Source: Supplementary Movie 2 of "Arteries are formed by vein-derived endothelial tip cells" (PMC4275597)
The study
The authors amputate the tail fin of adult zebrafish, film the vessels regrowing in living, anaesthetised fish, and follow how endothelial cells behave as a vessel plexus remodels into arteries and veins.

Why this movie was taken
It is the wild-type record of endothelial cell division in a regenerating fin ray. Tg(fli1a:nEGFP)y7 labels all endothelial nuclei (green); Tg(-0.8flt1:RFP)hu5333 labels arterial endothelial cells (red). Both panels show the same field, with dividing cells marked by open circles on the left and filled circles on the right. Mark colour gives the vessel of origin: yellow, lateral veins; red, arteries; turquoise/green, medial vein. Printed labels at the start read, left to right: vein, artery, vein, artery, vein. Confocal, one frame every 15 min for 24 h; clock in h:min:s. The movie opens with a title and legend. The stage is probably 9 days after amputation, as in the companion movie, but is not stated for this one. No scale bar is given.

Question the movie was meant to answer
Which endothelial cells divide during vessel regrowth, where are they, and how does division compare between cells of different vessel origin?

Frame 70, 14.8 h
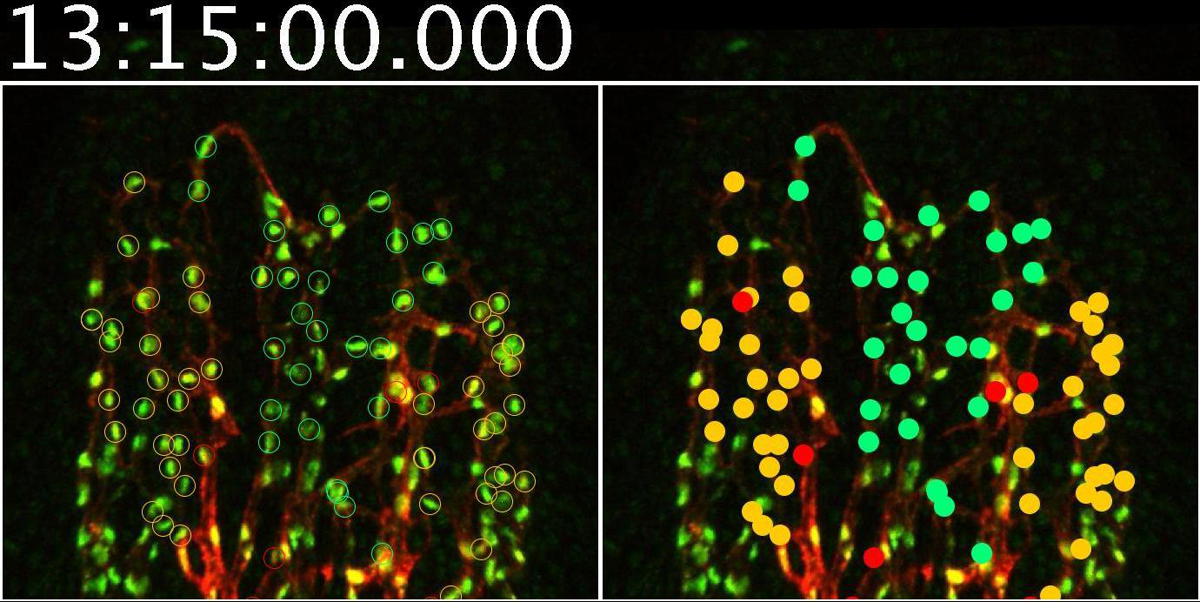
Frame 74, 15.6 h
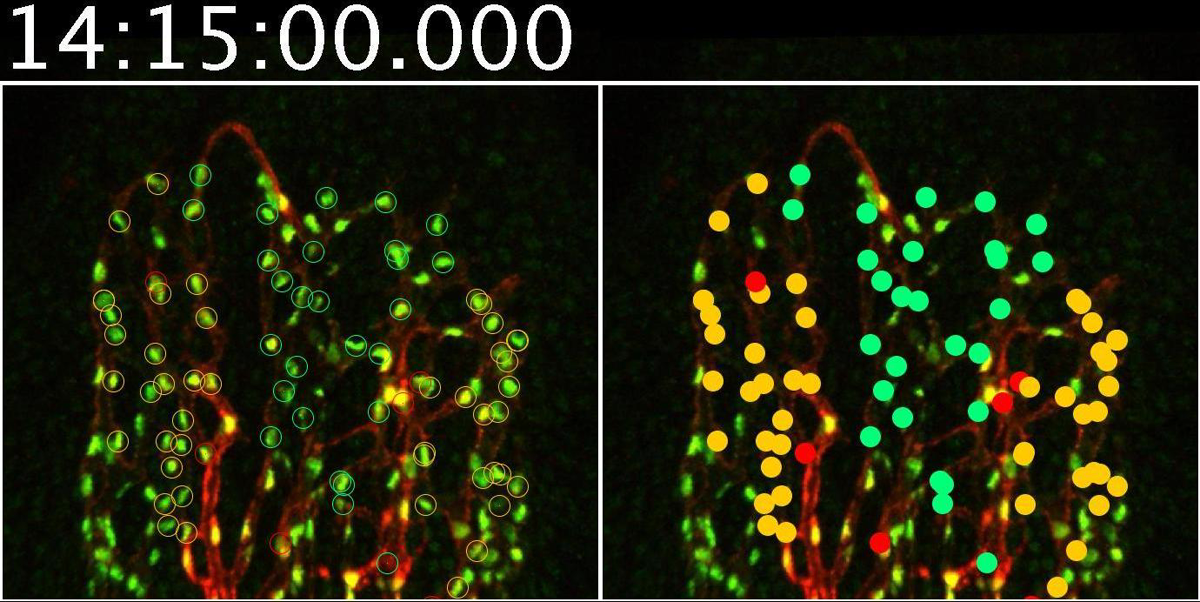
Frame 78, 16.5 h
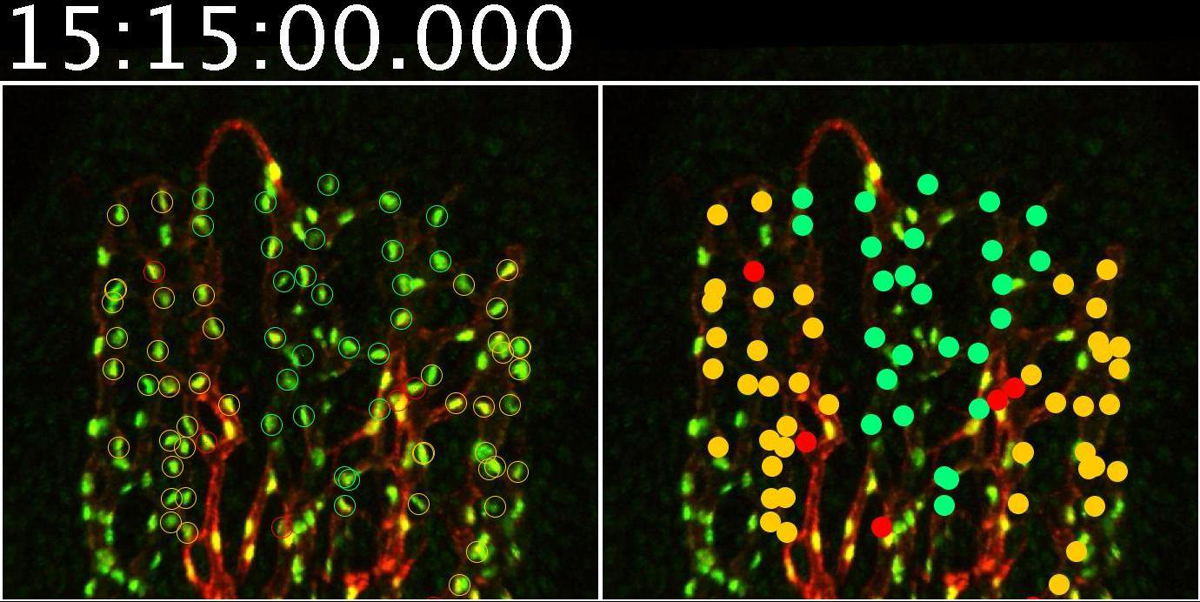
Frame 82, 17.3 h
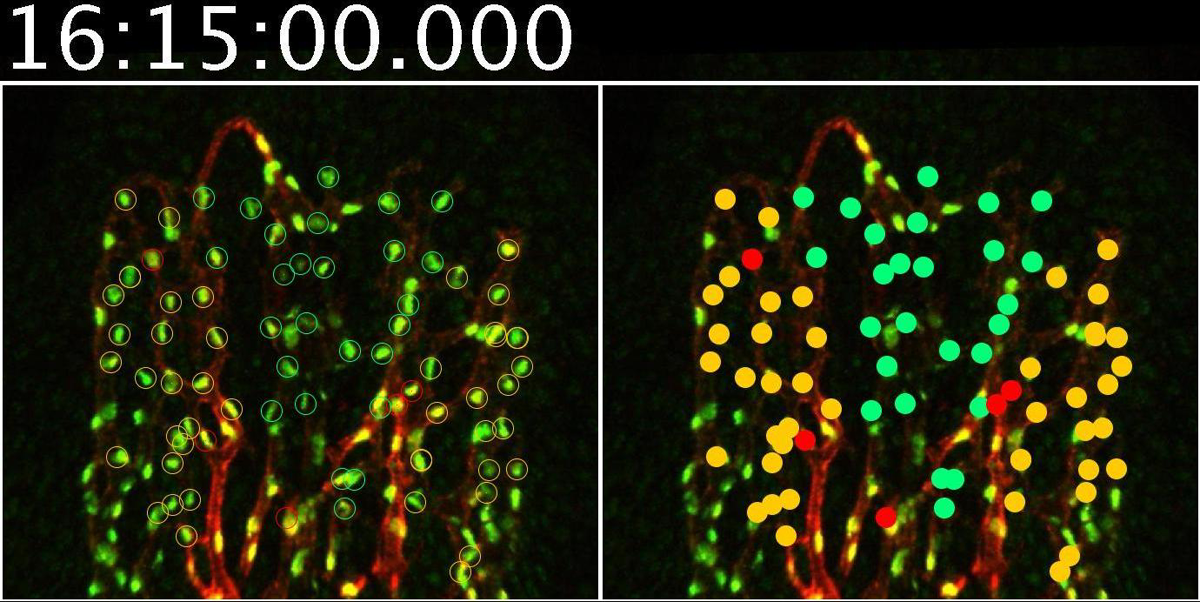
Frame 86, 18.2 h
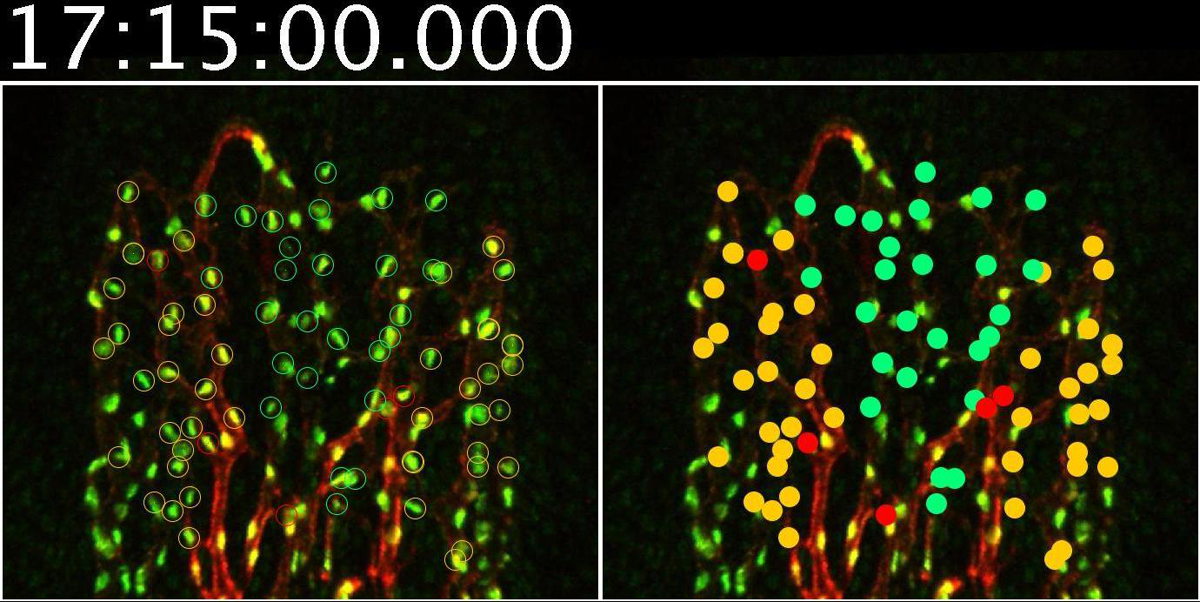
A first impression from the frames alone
A strongly flt1-positive vessel stretch lacks visible nuclei for hours, then is refilled by unmarked flt1-positive cells. Seen: after the two marked leaders pass the bend, it has no obvious nucleus from about 13:15, although flt1 signal is clear there. Unmarked flt1-positive nuclei climb from the stalk, reach the apex by about 18:00 and start down the far limb by 19:45. Inference: divided, vein-derived cells pioneer the route and a different group, with no marked division, consolidates it. Long cytoplasm from neighbouring cells probably spans the gap.

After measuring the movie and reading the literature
Follower cells refill a nucleus-free vessel bend
In one bend of one regrowing fish fin, two cells marked as having divided led a vessel round and left it without nuclei for three to four hours, until a trailing cell with a strong artery marker and no division mark moved through it, followed by weaker-marked cells.

A sprout from the shared medial vein of this fin ray climbs, bends left and descends into the forming artery. Two nuclei marked as products of division lead it. This is one bend in one fish; no second wild-type recording was supplied, and two other arches in the movie did not show the same gap by eye.

The gap itself is real. Green within 20 px of the apex stays at 35-47 from 13:30 to 16:00, against 189-254 when nuclei are there. The nucleus-free stretch reaches about 130 px, roughly 65 um by the published bar. Follower nuclei reach the apex at 17:45-18:00. The unlabelled panel of Movie 1, the same recording, agrees.

Two parts need correcting. The gap is clearly red but about half as bright as the artery trunk, and at first no redder than with the leaders present. And only one of three followers is strongly red. A saturated red peak travels with its nucleus, and the limb ahead brightens from about 70 to 110-138. The limb behind loses only a little once passing nuclei are excluded (81-99 to 61-93), so that cell did not hold all the red. Later apex cells are bright green but no redder than the leaders, which argues against bleed-through.

Red in the gap rises towards the follower. I infer a long cell with its leading end across the bend and its nucleus behind, helped by leader tails. Without membrane or junction labels this is untested, as are cause and lineage.

None of three followers has a division mark. Movie 1 dots, aligned to nuclei, put two of the three in the same medial-vein class as the leaders, against a group of different origin. The strongly red follower can be traced on the authors' dots to 0 h, where it already looks orange and joins a red process; Supplementary Fig. 4 shows it unlabelled. Its signal dims at frames 37-43 and 66-69, so a swap or missed division cannot be excluded.

The paper reports the turn, vein-derived supply, low arterial division and collective migration, and plots these tracks. I did not find the gap, follower order or early red state in the parts read. Mutant recordings form no comparable bend. It is a clear single example of known collective migration, with a modest open question: was this cell arterial before it turned? Photoconverting a red follower and imaging junctions would decide it.

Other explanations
1. Nuclei present but out of focus: unlikely (5%). Confocal stacks were taken; projection is likely but not stated for the movies. Red is sharp in the gap for 11 frames with green at background, and flanking nuclei are bright.
2. Followers are untracked daughters of the leaders: unlikely for 2 of 3 (7%), which carry their own dots below the leaders before the bend forms. Not excluded for the third, which is untracked.
3. A group of different origin consolidates the route: against the authors' labels for 2 of 3 followers. But the high-flt1 cell was red and joined to a red process at 0 h, so it may be of arterial origin before the movie (20%).
4. flt1 switched on inside the bend: not needed for the first follower, saturated before reaching the apex (frames 74-76). Late rise in gap red (frames 77-81) fits its approach, but local induction is not excluded (15%). Double red lines by eye suggest a lumen; flow is not visible.
5. Unmarked division of the follower at frames 66-71, when its nucleus looks diffuse: not excluded (15%). Marks are manual.
6. Drift, splice or display artefact: unlikely; intensity steady, movement relative to neighbours.

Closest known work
Nearest opened: PMC4275597 (source). Same cells and route, vein-derived artery, collective migration. Left as new: in 1 bend, the gap, the order (divided leaders, then an unmarked high-flt1 follower), and that this tracked follower looks flt1-high at 0 h.
PMC7387577 (review, opened at selected passages): tip-cell division with tip/stalk order re-established, rearrangement and replacement against flow, in embryos. No fin arch or high-flt1 follower in the passages read.
Abstract only, not opened: PMC6294260 (venous cells displace arterial cells in the embryo trunk; opposite replacement); PMC8918813 (migration from veins to arteries, division in veins); PMC10991410 (retinal tip cells give arterial cells); PMC8380458 (anastomosis and cell pairing in embryos).

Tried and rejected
Claim that the empty right limb fades fourfold: withdrawn; the high value was passing nuclei, and nucleus-free values fall only from 81-99 to 61-93. Gap as 'strongly' red: about half of trunk. Bleed-through as the source of red: rejected, since nuclei with green about 250 have red 73-106. Automated arc path jumps on the right limb after about frame 96; not used there. Two other arches inspected by eye, no equal gap, not measured. Dots were followed by eye after offset correction, not by an automatic tracker. Mutant movies give no clean negative, because no comparable arch forms; Movie 5 was decoded but only its stills in Fig. 5 were viewed.

